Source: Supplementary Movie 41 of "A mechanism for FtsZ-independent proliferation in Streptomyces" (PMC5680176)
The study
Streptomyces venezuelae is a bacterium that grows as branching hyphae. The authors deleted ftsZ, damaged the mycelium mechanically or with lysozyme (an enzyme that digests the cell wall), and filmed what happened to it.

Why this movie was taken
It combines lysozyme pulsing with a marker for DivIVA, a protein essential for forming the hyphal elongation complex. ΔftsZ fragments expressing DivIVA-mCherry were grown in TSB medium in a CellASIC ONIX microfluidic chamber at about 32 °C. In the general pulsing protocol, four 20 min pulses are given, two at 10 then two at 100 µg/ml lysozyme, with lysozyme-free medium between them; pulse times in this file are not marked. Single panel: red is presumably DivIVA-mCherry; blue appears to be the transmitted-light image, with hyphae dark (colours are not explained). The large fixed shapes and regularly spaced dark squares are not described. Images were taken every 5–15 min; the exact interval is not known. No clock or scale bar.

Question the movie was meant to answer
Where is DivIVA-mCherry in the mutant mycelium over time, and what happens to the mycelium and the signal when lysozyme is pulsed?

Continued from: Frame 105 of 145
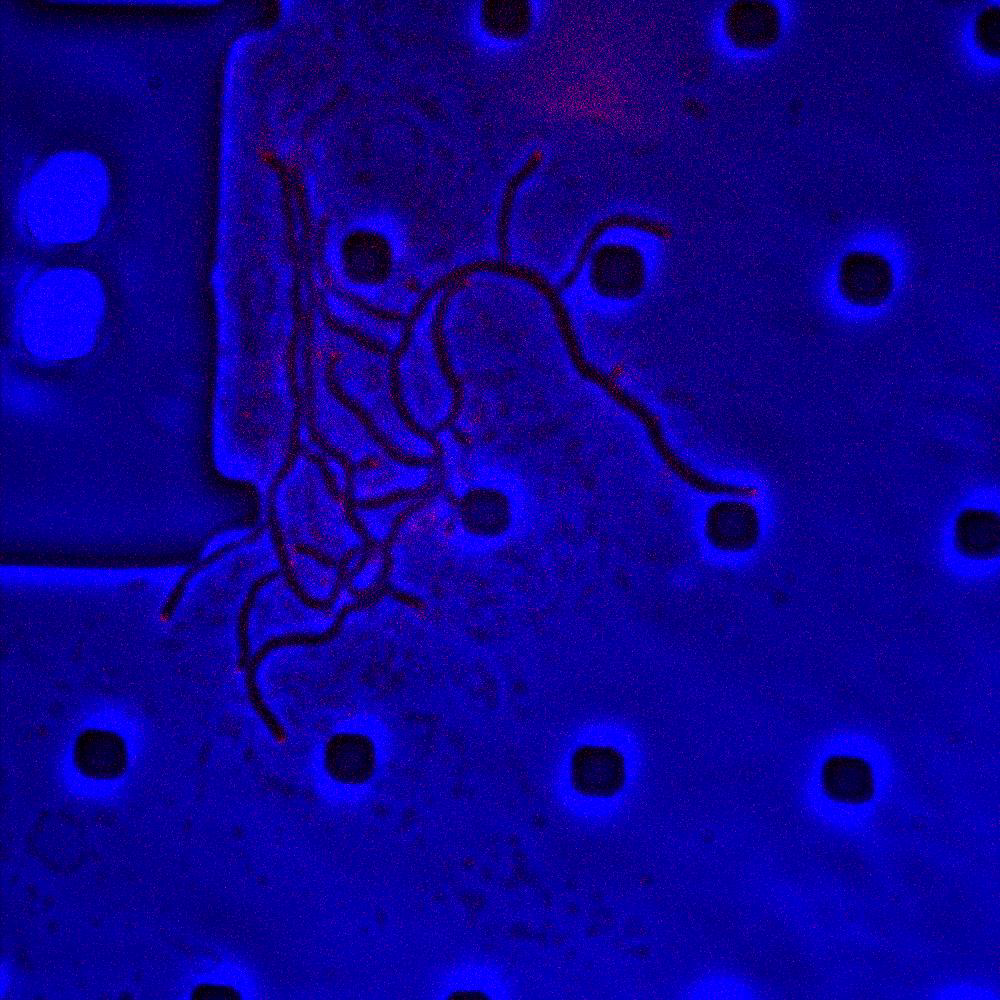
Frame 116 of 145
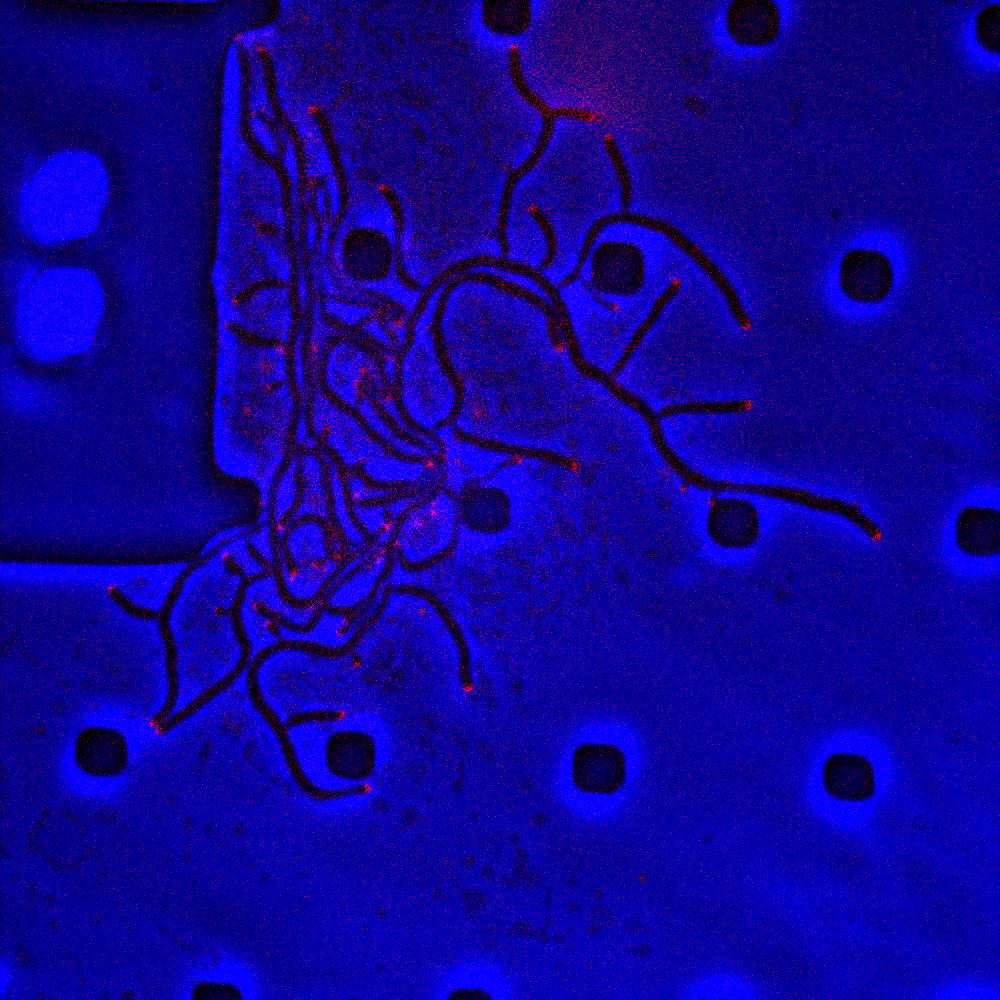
The survivor is multiplying its growth sites faster than before, turning a sparse frame of hyphae into a dense mycelium. The suspected bud behind the leading apex is now a long branch with DivIVA-mCherry at its end. A second branch emerged beyond it, and others arose along the arch, toward the chamber wall and in the core. The leading tip advanced steadily by roughly twelve hyphal widths, a little over one per frame, so this branching has not visibly slowed it.

One upper arch hypha forked close behind its tip. As that tip turned, a DivIVA spot stayed at the bend and soon led a new arm, probably because part of the apical cluster was left behind, as in the tip-focus splitting described in S. coelicolor (PMC3297577).

The inner branch that ran into the main shaft now slides along it with its own focus, so the two did not fuse. Two lower hyphae have just met near a pillar, which shows only contact. I see no emptying or bulging, so there is no sign of a new lysozyme breach.

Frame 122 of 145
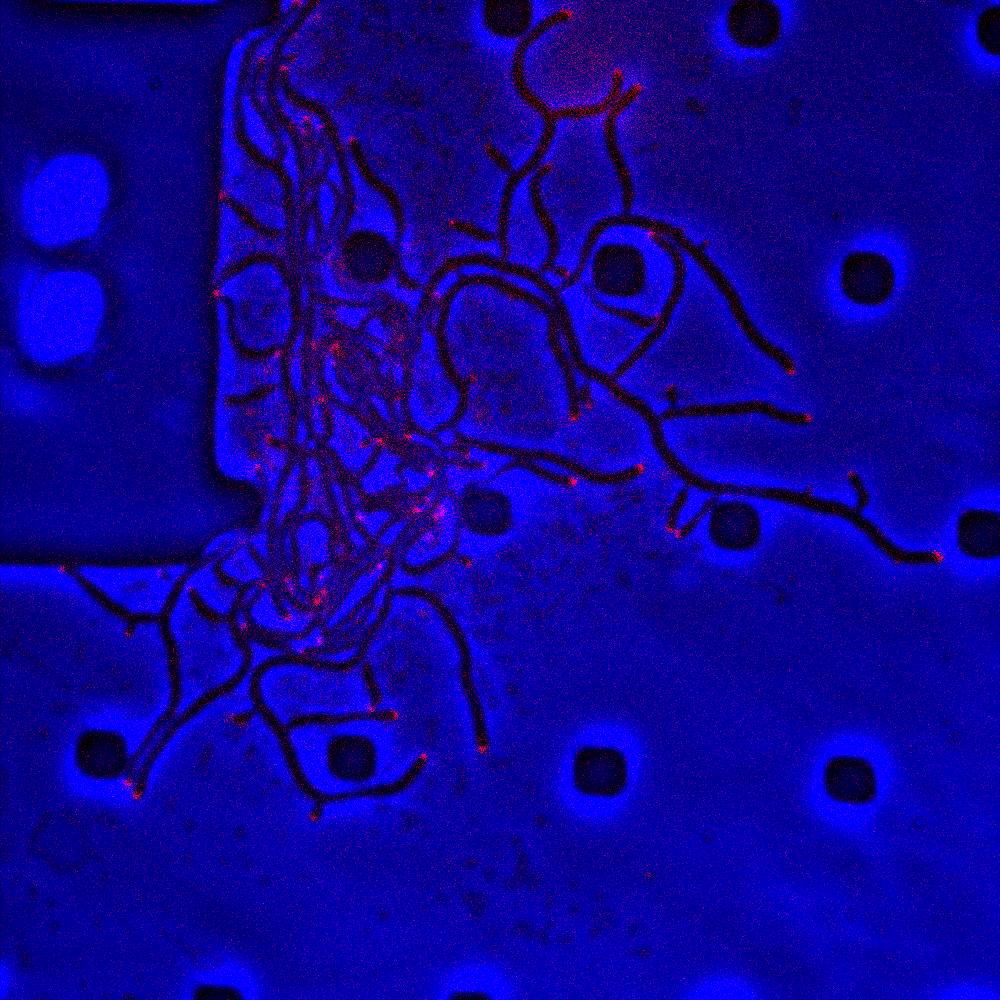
The survivor keeps growing steadily while side branches form along hyphae that were apical extensions only recently. The leading tip and the free arms near it each gained about five hyphal widths, close to their earlier rate, so adding tips has still not visibly slowed them. Two DivIVA-mCherry foci seen last time on the shaft beside a pillar became branches. Other buds now stud the older wall, including one on the outer side of the lowest hypha's bend, where curvature may favour DivIVA assembly.

The two lower hyphae that had met now run side by side with separate foci, so they did not fuse. Above the arch, one arm of the forked hypha ran into a neighbouring tip, and two foci now continue beyond the contact. The inner branch has slid away from the main shaft; its end shows two slowly separating foci, perhaps a dividing apex or a second tip alongside.

I see no emptying or bulging in traceable hyphae; the core is too crowded to judge.

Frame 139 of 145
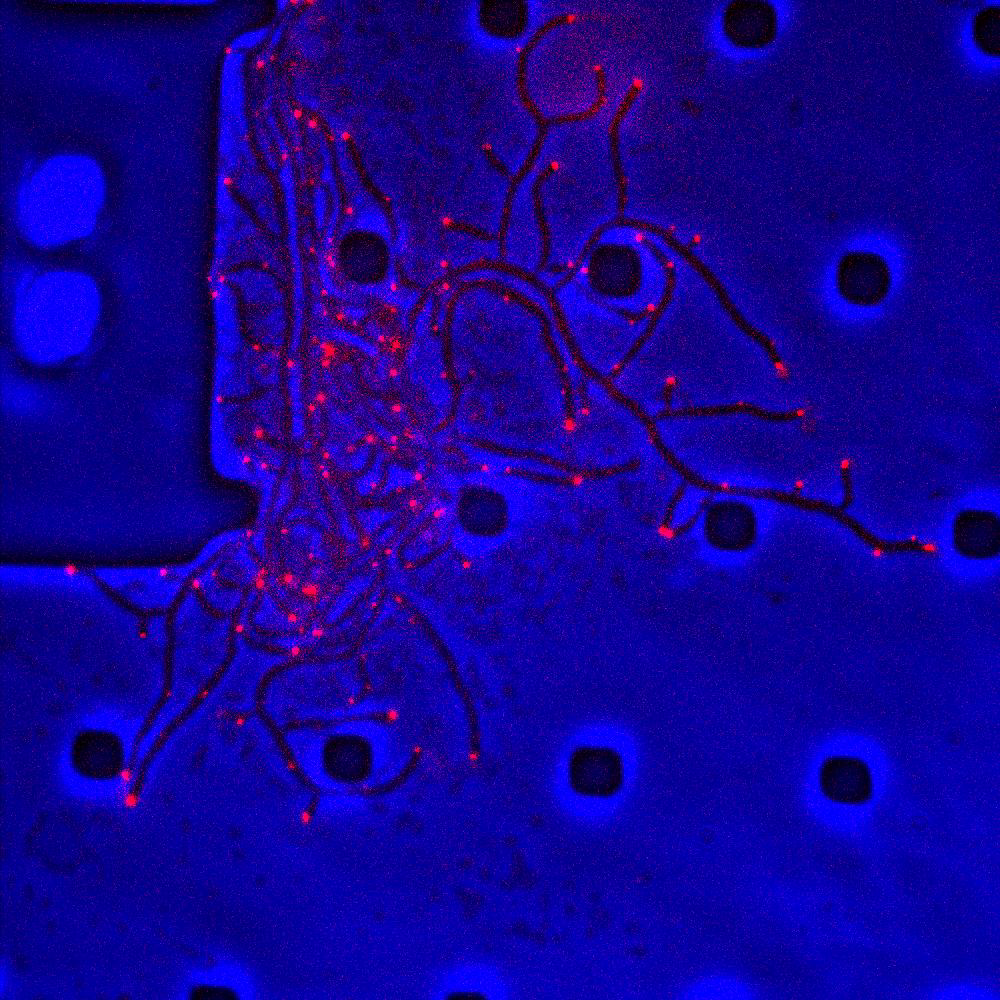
The survivor has stopped growing and part of it now seems to be lysing, repeating the arrest-then-collapse sequence of the earlier networks. Most tips gained about one hyphal width or slightly more soon after the last note, then stalled within about two frames. One arm of the fork above the arch pulled away from its neighbour, so those tips had touched without fusing. Later the leading tips drew back by about one and a half to two widths, much of it shortly before and as the hyphae began to pale, which fits falling turgor. The core, inner loop and lower hyphae paled late and most strongly. The leading hypha and nearby branches remain darker, perhaps because drainage is slow or a partition separates them. At one outer tip a faint haze of DivIVA-mCherry now lies just beyond the apex, perhaps a first leak.

DivIVA-mCherry at arrested tips rose two- to threefold over about ten frames with steady focus, and detectable foci on the outer hyphae tripled, many on older wall without growing into branches. DivIVA therefore keeps clustering while elongation is off. In other Streptomyces work, overproducing the kinase AfsK dismantles the tip cluster and multiplies growth sites (PMC13432765); here the tip clusters grew instead, so the mechanism may differ. A renewed lysozyme pulse is the likely trigger, though unmarked.

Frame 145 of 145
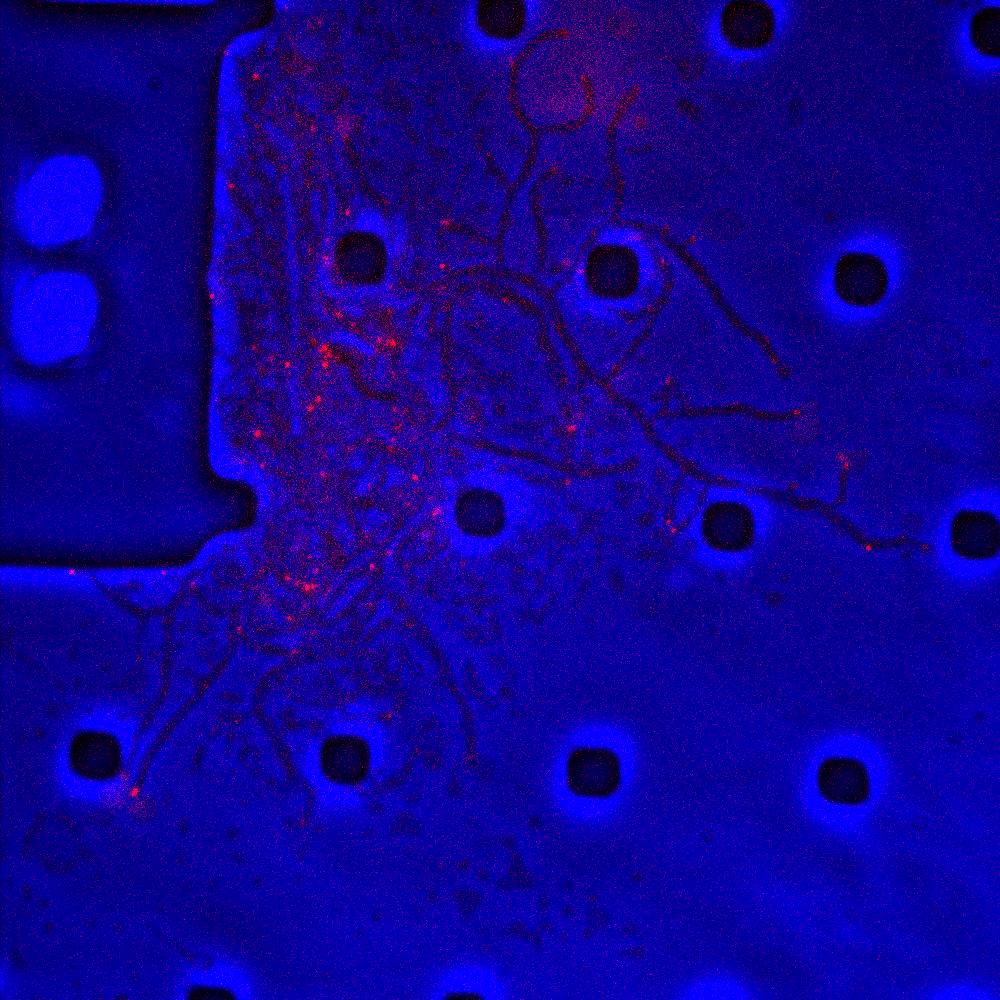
The last survivor is now losing its contents, and several of its outer apices appear to have burst. Diffuse, rounded clouds of DivIVA-mCherry spread just beyond the ends of the leading hypha and the outer branches, while compact clusters shrank or vanished behind them. The protein was therefore expelled, or sits on material pushed out of the tip, rather than simply dispersing inside. This makes the apex, where the wall is newest and still being built, a likely breach site.

The arch, leading hypha and outer branches then paled gradually over several frames, more slowly than the near-instant emptying of the earlier lower network. This favours slow leakage over my suggested sealed partition, although a leaky membrane is possible and these hyphae still keep some contrast. The forked branches above the arch drew back by about one hyphal width, consistent with further turgor loss.

Tips stopped long before losing DivIVA, so its loss followed arrest rather than causing it. Some foci persist in the drained core, where one short curved hypha remains dark. It could be sealed off, as the earlier survivor was, but it shows no growth by the movie's end. Lysozyme remains the likely cause.

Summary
Streptomyces hyphae grow at their tips, where DivIVA clusters direct wall synthesis; without FtsZ they lack cross-walls, though an S. coelicolor ftsZ mutant still forms cross-membranes, some of which can be tight in that species (PMC4909990). Times are frame numbers because the interval is uncertain (5–15 min; 12–36 h in total). Through about frame 51, tips elongated by roughly one hyphal width per frame behind compact DivIVA-mCherry foci, and several lateral foci became branches, turning two of the three starting fragments into a dense colony. The edge fragment and a lone lower hypha stopped at about frame 23 and lysed at 36–38. Hyphae from the central fragment stalled at about 52 and those from the unbranched fragment at about 60; they emptied in the same order by 68. One short branched piece kept its contents, regrew from about 70 and branched widely through 122, so polarized growth can restart without FtsZ. This regrown network arrested at about 124, leaked from several tips from about 139 and was draining throughout at 145. Lysozyme is the likely cause of the collapses, but the movie does not show when it was present.

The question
The movie answers this partly. Location is clear: DivIVA-mCherry sits at growing tips and at many sites before branches emerge (frames 1–14, 46–51, 86–122). After arrest, foci do not disperse but brighten: stalled tips outshone a growing tip in the same frames (53–60), and in the last arrest tip signal rose two- to threefold while detectable foci on the outer hyphae tripled (122–134). Lysis then removes most tip foci, and at the end DivIVA-mCherry spills out as clouds beyond several apices (139–145). The mycelium goes through arrest, collapse, regrowth from one survivor (68–105) and a second arrest and collapse. Linking these events to lysozyme is only an inference, since pulses are unmarked and this movie contains no untreated control. Shared dimming of growing tips and the blurred frame are focus effects (23, 39, 103), so a missing focus in a single frame is weak evidence of DivIVA loss.

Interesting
1. One piece outlived its drained neighbours (68–86), with a dark end that stops abruptly. It may have been sealed by existing cross-membranes or by membrane closing at a wound. I am confident it survived, but not how. A membrane dye, with photobleaching of cytoplasmic GFP before a pulse, would show whether compartments already existed.

2. DivIVA keeps accumulating after growth stops, at tips and at new foci that do not branch (53–62, 125–136). Blocked wall synthesis or lost turgor may uncouple recruitment from elongation. The uncoupling is clear, its cause unknown. Fluorescent D-amino acids, with separate wall-inhibitor and osmotic-shock treatments in fixed focus, could distinguish these.

3. Arrest comes ten or more frames before visible emptying, with some tips drawing back one to two hyphal widths, and remnants or DivIVA clouds then appear at apices (36, 64, 68, 139–145). The newest wall at the tip may be the weakest point. The order is fairly certain, the tip as the breach site a guess. Propidium iodide, marked pulses and osmotic support, imaged at short intervals, would test it.

